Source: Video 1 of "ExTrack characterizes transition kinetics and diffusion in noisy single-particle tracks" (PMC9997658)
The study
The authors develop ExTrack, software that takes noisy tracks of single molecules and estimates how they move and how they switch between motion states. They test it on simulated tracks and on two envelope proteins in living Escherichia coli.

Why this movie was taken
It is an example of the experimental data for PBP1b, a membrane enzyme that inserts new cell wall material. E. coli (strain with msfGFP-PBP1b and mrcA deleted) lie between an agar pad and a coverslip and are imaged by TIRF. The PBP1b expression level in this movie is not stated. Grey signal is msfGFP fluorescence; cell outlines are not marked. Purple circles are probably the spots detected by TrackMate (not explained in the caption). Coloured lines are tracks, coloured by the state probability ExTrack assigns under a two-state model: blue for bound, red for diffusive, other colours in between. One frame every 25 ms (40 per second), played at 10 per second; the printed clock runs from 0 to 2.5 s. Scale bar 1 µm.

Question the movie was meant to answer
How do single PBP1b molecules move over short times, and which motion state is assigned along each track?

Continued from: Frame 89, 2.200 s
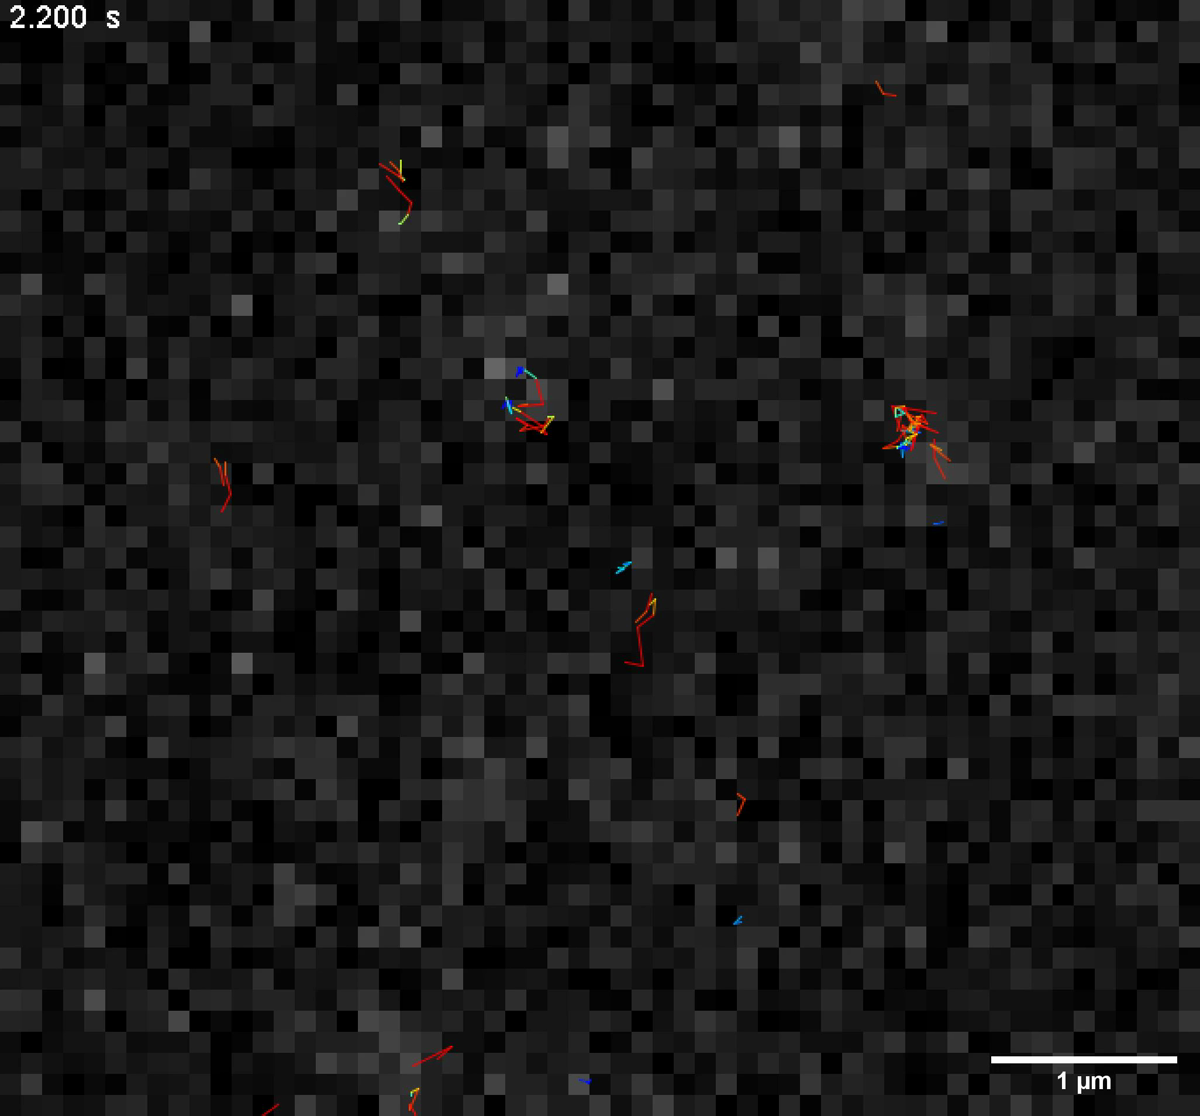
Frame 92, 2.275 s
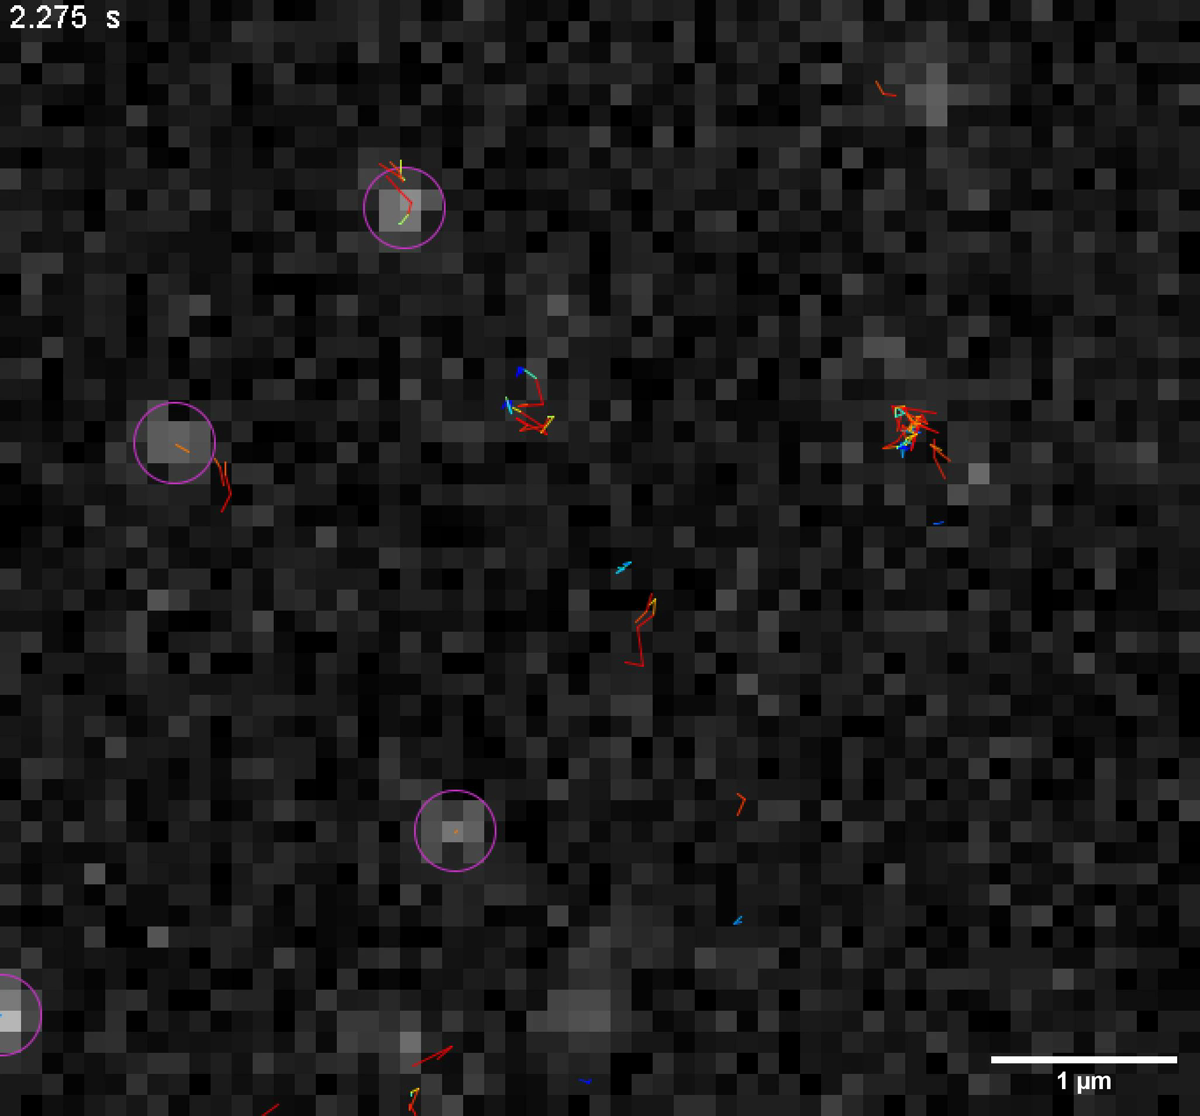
PBP1b becomes detectable again at five sites within 75 ms, supporting the view that the unmarked membrane still held enzyme. At the left, it is probably searching: faint signal beside its earlier track is followed by a spot about 0.2 µm away at 2.250 s, then a step of about 0.09 µm scored mostly diffusive.

Below and left of centre, a newly tracked PBP1b hardly moves over one 25 ms interval, yet ExTrack also scores it mostly diffusive. One small displacement can occur by chance during diffusion, and the score probably also draws on later positions in the track. Another, cut by the left field edge, barely moves and is scored mostly bound, but its clipped spot makes that position less reliable.

Higher in the field, PBP1b returns to its old track after about 0.7 s, as recovery or a new arrival. Near the upper right, a spot lasts two frames, then dims and spreads. Above the centre, signal at the former hold briefly strengthens without being marked, leaving release or bleaching unresolved.

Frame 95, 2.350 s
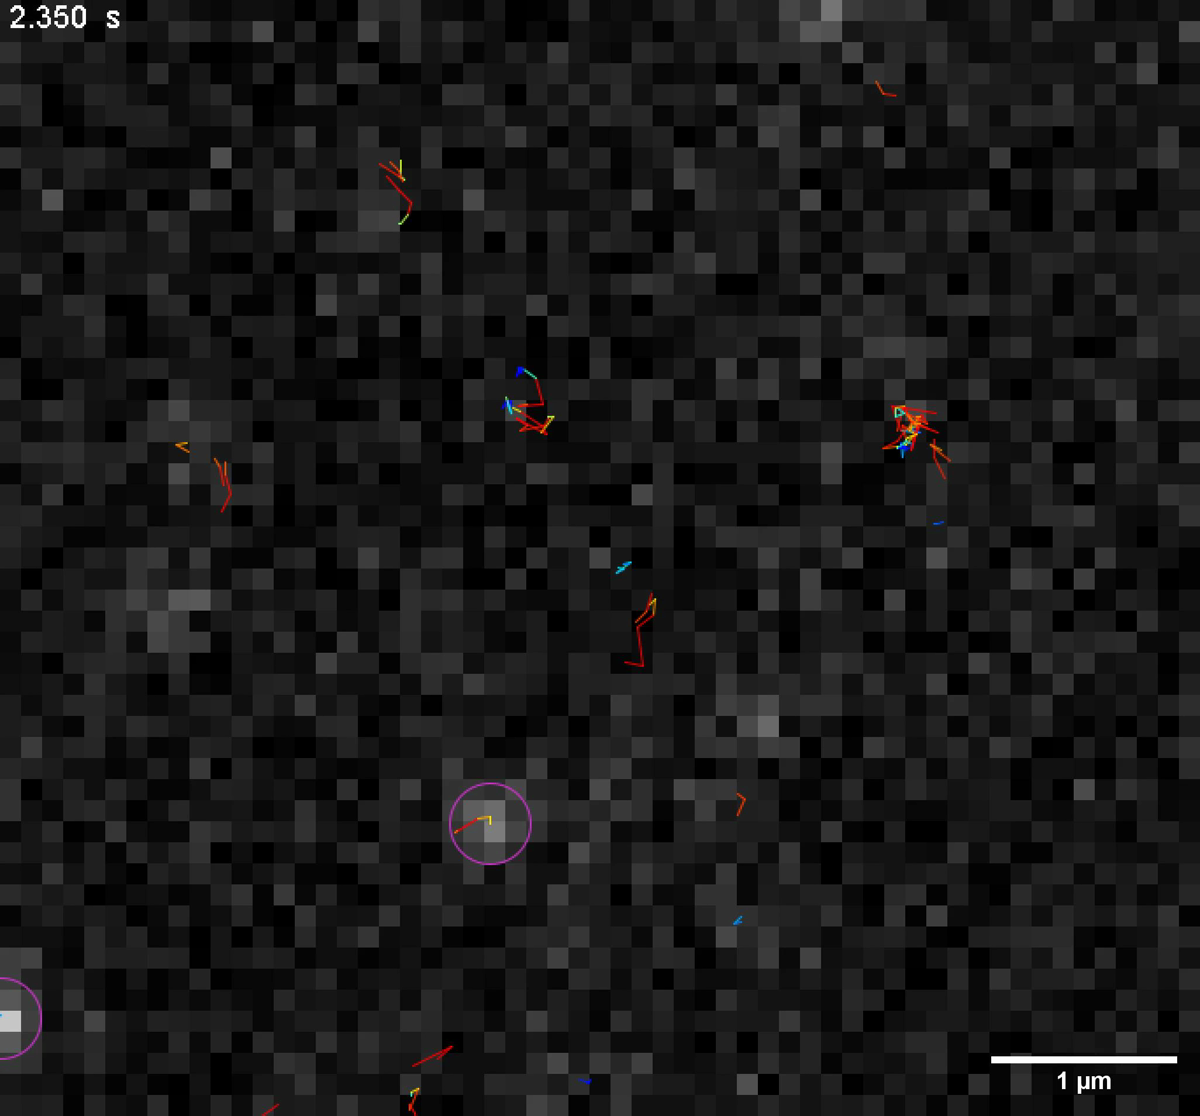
Below and left of centre, a PBP1b molecule searches and may then slow, with steps shrinking from about 0.13 to 0.07 to 0.03 µm. ExTrack shifts it from diffusive to intermediate, not bound, so capture by the wall or a partner remains only possible. Its spot is brightest at 2.300 s, straight after the longest step, and has dimmed by the shortest, so brightness again does not simply follow mobility.

At the left field edge, PBP1b dims and recovers while staying within about 0.1 µm, still scored mostly bound. That fits an anchored enzyme with fluctuating fluorescence, although its clipped spot limits confidence.

At the left, PBP1b steps back about 0.07 µm, scored mostly diffusive, then fades. Broad signal at 2.350 s lies about 0.8 µm away, probably too far for membrane diffusion in that time and thus likely another molecule.

Higher in the field, PBP1b drifts about 0.1 µm, leaves weak signal farther along, and is lost. Near the lower edge, PBP1b is marked only once, about 0.15 µm from the old hold, too far to support continued anchoring.

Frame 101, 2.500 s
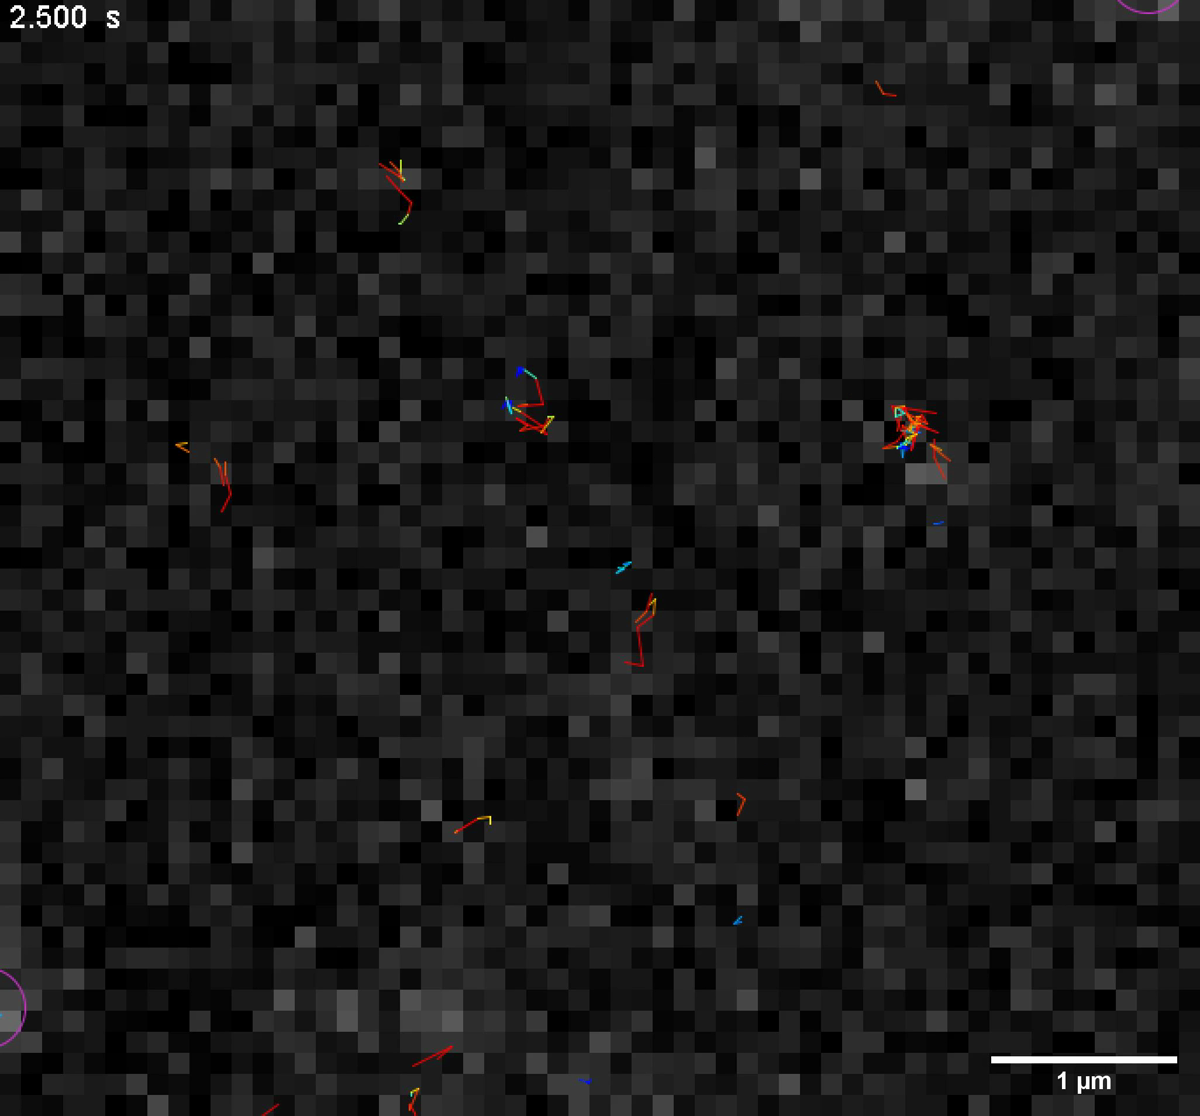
The field now holds mostly PBP1b too dim or too mobile to follow, and no new track forms inside it. At the left field edge, PBP1b brightens at 2.375 s, is nearly lost at 2.425 s, then returns within about 0.1 µm through 2.500 s. That still fits an anchored, flickering enzyme, though its spot is clipped.

Below and left of centre, the slowing PBP1b fades almost in place, so capture and msfGFP bleaching stay unresolved. Near the lower edge, one PBP1b is marked beside an earlier diffusive track, and at 2.500 s unmarked signal spreads broadly there, probably from fast search. Another, left of centre, is marked for a single frame. To the right, faint signal returns about 0.2 µm from the old holds, so that area probably still contains enzyme.

Overall, individual PBP1b molecules alternate between apparent search and holds, the longest clear one about 375 ms. Flickering and short tracks limit dwell times, and no frame shows wall synthesis.

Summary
PBP1b is a membrane enzyme that builds peptidoglycan. It probably diffuses until the wall or a partner holds it. Early on, one molecule stayed within about 0.08 µm (0.125–0.250 s), while another moved about 0.38 µm (0.275–0.375 s). Above the centre, one PBP1b passed from wandering to a hold of about 0.3 s, lasting until 1.050 s. After a gap, that molecule or another moved through the area and was held about 0.2 µm away from 1.675 to 2.050 s, the longest clear hold at about 375 ms. To the right, PBP1b was held from 0.675 to 0.950 s and then repeatedly alternated between slow and fast movement, but neighbouring enzymes probably overlapped there. Near the lower edge, weak signal stayed at one site from the start until about 1.3 s; it brightened into a bound-scored track only at 0.525–0.625 s. By 2.500 s most PBP1b was too dim or too mobile to follow. Capture is inferred from low mobility; no frame shows wall synthesis, and lost spots do not distinguish release from bleaching.

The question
The movie answers it partly. Diffusive-scored PBP1b commonly moves about 0.06–0.24 µm per 25 ms, whereas bound-scored PBP1b usually stays within about 0.05 µm of one place, probably near localisation error. Earlier tracking gave about 0.075 µm²/s for diffusive PBP1b [PMC7002073], which predicts about 0.09 µm per 25 ms; roughly a quarter of free steps would then be under 0.05 µm, so one short step is no evidence of capture. The frame at 0.575 s shows bound, diffusive and intermediate tracks together. Switching from diffusive to bound within one track is clearest above the centre, at 0.700–0.775 s and 1.650–1.750 s; the frame at 1.850 s shows the second hold. Release is less secure, because the right-hand tracks may mix molecules. Many tracks have only a few positions and intermediate scores, so this movie alone cannot give reliable switching rates or bound fractions.

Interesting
First, PBP1b is held repeatedly within about 0.2 µm to the right and above the centre. These areas may contain synthesis sites or partner clusters, though chance and cell geometry are alternatives. Confidence is low. Longer maps with cell outlines, LpoB imaging and comparison with simulated random capture would test it.

Second, PBP1b brightness varies during holds: between 1.775 and 2.025 s the held spot dims, recovers and dims again by more than a third without moving. I am fairly sure of the fluctuation, less of its cause: msfGFP photophysics, noise or axial movement. Fixed cells and a brighter HaloTag dye would help.

Third, near the lower edge PBP1b is marked again and again within about 0.1 µm of one site from 0.100 to 1.225 s, with weak signal there in most frames between. Its scored track covers only about 0.1 s of this, so real holds may greatly outlast their tracks, or molecules may replace one another. Confidence is moderate. Sparse labelling with a photostable dye, using stroboscopic illumination at longer intervals, would separate these. Losing LpoB lowers the bound fraction in earlier work [PMC7002073]; a catalytic mutant would test whether holds depend on activity.

